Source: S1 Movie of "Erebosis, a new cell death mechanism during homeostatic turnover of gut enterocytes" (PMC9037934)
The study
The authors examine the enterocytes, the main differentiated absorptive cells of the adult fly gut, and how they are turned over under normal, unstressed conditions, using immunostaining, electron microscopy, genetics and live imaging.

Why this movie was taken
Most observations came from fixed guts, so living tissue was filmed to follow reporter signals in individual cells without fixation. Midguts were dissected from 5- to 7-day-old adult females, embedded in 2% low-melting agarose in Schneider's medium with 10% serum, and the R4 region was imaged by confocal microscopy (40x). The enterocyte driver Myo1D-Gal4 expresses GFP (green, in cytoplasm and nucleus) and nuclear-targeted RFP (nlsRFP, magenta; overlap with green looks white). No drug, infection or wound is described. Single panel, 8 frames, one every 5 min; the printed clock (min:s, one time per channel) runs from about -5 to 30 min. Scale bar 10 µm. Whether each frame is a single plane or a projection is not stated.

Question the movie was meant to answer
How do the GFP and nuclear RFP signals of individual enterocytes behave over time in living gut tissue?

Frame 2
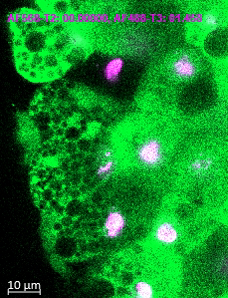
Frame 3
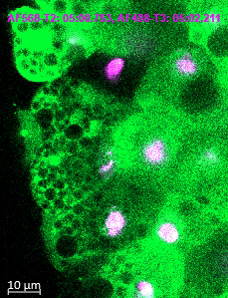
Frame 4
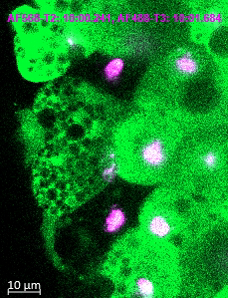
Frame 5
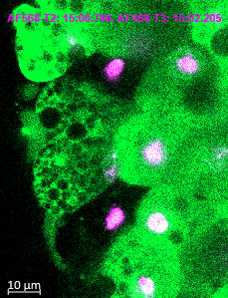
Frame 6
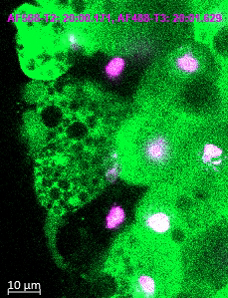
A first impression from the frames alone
Switch-like loss of cytoplasmic GFP with nuclear RFP retained. The cell is dim but roughly steady in frames 1-3, loses most cytoplasmic GFP between 5 and 10 min, and is nearly empty by 15 min, while its nlsRFP nucleus stays compact. Transcriptional shutdown cannot clear existing GFP this fast, so leakage, proteolysis or pH quenching must act. The dim plateau followed by a drop suggests a threshold event rather than a steady decline. Other work already attributes such loss in erebosis to transient pores (PMC13489435), so the live kinetics are of more interest than the state itself. Only one complete transition is seen.

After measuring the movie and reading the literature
Dying gut cell empties its GFP within minutes
In a living fly gut, one absorptive cell lost most of its cytoplasmic green protein within one 5-minute interval while its nucleus stayed bright and bright neighbouring cytoplasm moved in on one side; the paper itself reports the rapid loss and points to this very cell in a figure.

What cannot be tested comes first. This is one transition, in one cell, in one explanted gut, with no depth information and no probe for leakage, acidity or proteolysis. The event is seen; its cause is inferred.

An enterocyte that is already dimmer than its neighbours empties abruptly. Its cytoplasm reads 97, 97 and 95 grey levels, then 26 and 20, and stays low. Some 92% of the fall lies between frames 3 and 4, clock 5 to 10 min. Neighbours keep their brightness, and image structure changes only in this cell, so drift, bleaching and a general focus change are excluded and a local one is unlikely. The nucleus keeps its edge and a green excess of about 100 levels over its surroundings; its red is saturated, so only its presence can be claimed. The observation is confirmed.

The first reader is right that stopped transcription is too slow. 'Threshold' goes beyond three flat frames and one step. Quenching is disfavoured by a negative GFP nanobody stain in fixed erebotic cells. Escape through a transiently leaky membrane is favoured, mainly because a later paper says so, citing a preprint I could not open. Against it: no brightening outside the tissue, no entry of fed propidium iodide, and GFP kept in the nucleus.

A feature not noted by the first reader is a change of shape. In the same interval the right side of the dim profile shrinks by about a third, with borders moving inward in 18 of 19 directions; other intervals show 0 to 5, and the already dark cell does not change. One of two bright neighbours' nuclei moves towards the cell. Loss of signal alone would not brighten that space. But the basal rim barely moves and the upper neighbour's nucleus stays put, so I claim one-sided inward movement, not collapse of the cell.

The main finding is not new. The paper states that cytoplasmic GFP is lost within 5 minutes and nuclear signals last at least 12 hours; Fig 2E marks this very cell, and Fig 2C names the state and marks neighbour protrusions. I viewed all four figures and all eight supplementary figures; only Fig 2E shows the time-lapse, and none plots an intensity or shape trace. What remains is a small, single-case addition: the shape change falls in the same interval as the loss. Fast z-stacks with a membrane marker would show which comes first.

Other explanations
Probabilities for the cause of green loss: escape 60%, the others below.
1) Rapid intracellular proteolysis (about 17%). For: commentary PMC9041755 says 'degraded'; nanobody negative; no escaped cloud. Against: about 3/4 of a stable protein gone in 5 min with the nucleus spared; does not by itself explain inward movement.
2) Local focus change or a neighbour/flap moving out of the plane (about 12%). For: plane or projection not stated; neighbours do move in this interval; the shape change is one-sided. Against: same nucleus with the same edge sharpness, green absent in the whole cell incl. its unmoved basal side, no matching change in four other patches. No z-stack, so not closed.
3) pH quenching (about 7%). Against: nanobody negative in fixed erebotic cells, nuclear green survives. Not measured in this cell.
4) Bleaching, drift, display artefact (<2%): neighbours constant.
5) Transcriptional shutdown (<2%): cannot clear existing GFP in 5 min (established knowledge; the first reader is right).
Separate question, the trigger: explant, agarose or light damage (about 25%). For: ex vivo, n=1, no unilluminated control. Against: dark cells with nuclear RFP are common in guts fixed after dissection (Fig 2C).

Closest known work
PMC9037934 (source, opened) is nearest: same cell, same event, same 5-min bound; left as new are only the intensity trace and the one-sided shape change in the same interval, in one cell.
PMC13489435 (opened, passages): acute simultaneous Ance entry and cytoplasmic protein loss through transient pores, citing Morikawa & Yoo, bioRxiv 2026, 'A non-lytic membrane permeabilization program drives epithelial cell turnover in vivo' (seen only as a reference; may already hold live kinetics).
PMC9041755 (opened, passages): commentary, early erebosis within 5 min, calls it degradation.
PMC13462174 (opened, passages): cytoplasmic fluidity and erebosis frequency; not the loss event.
PMC6277200 (opened, passages): live midgut imaging; extrusion, and one enterocyte taking up Sytox between 10.6 and 12.0 h, slower and different.
PMC10448536 (abstract only): toxin-induced purge of apical cytoplasm with recovery; different trigger.

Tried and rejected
Drift, bleaching, saturation and general focus change rejected as causes of the green loss. Dense optical flow shows inflow at 3->4 but is unreliable where brightness changes; nucleus tracks and border distances used instead. Fixed circular patches were contaminated by moving neighbours and replaced by the tracked mask. True nuclear GFP loss rejected: the fall is no larger than the lost surrounding haze. My first wording, collapse of the whole cell, was withdrawn: the basal rim and upper neighbour's nucleus do not move in. Scale-bar detection returned nothing. Searches gave no nearer match. Not possible here: z-check, dye entry, pH, proteasome block, repeat events.

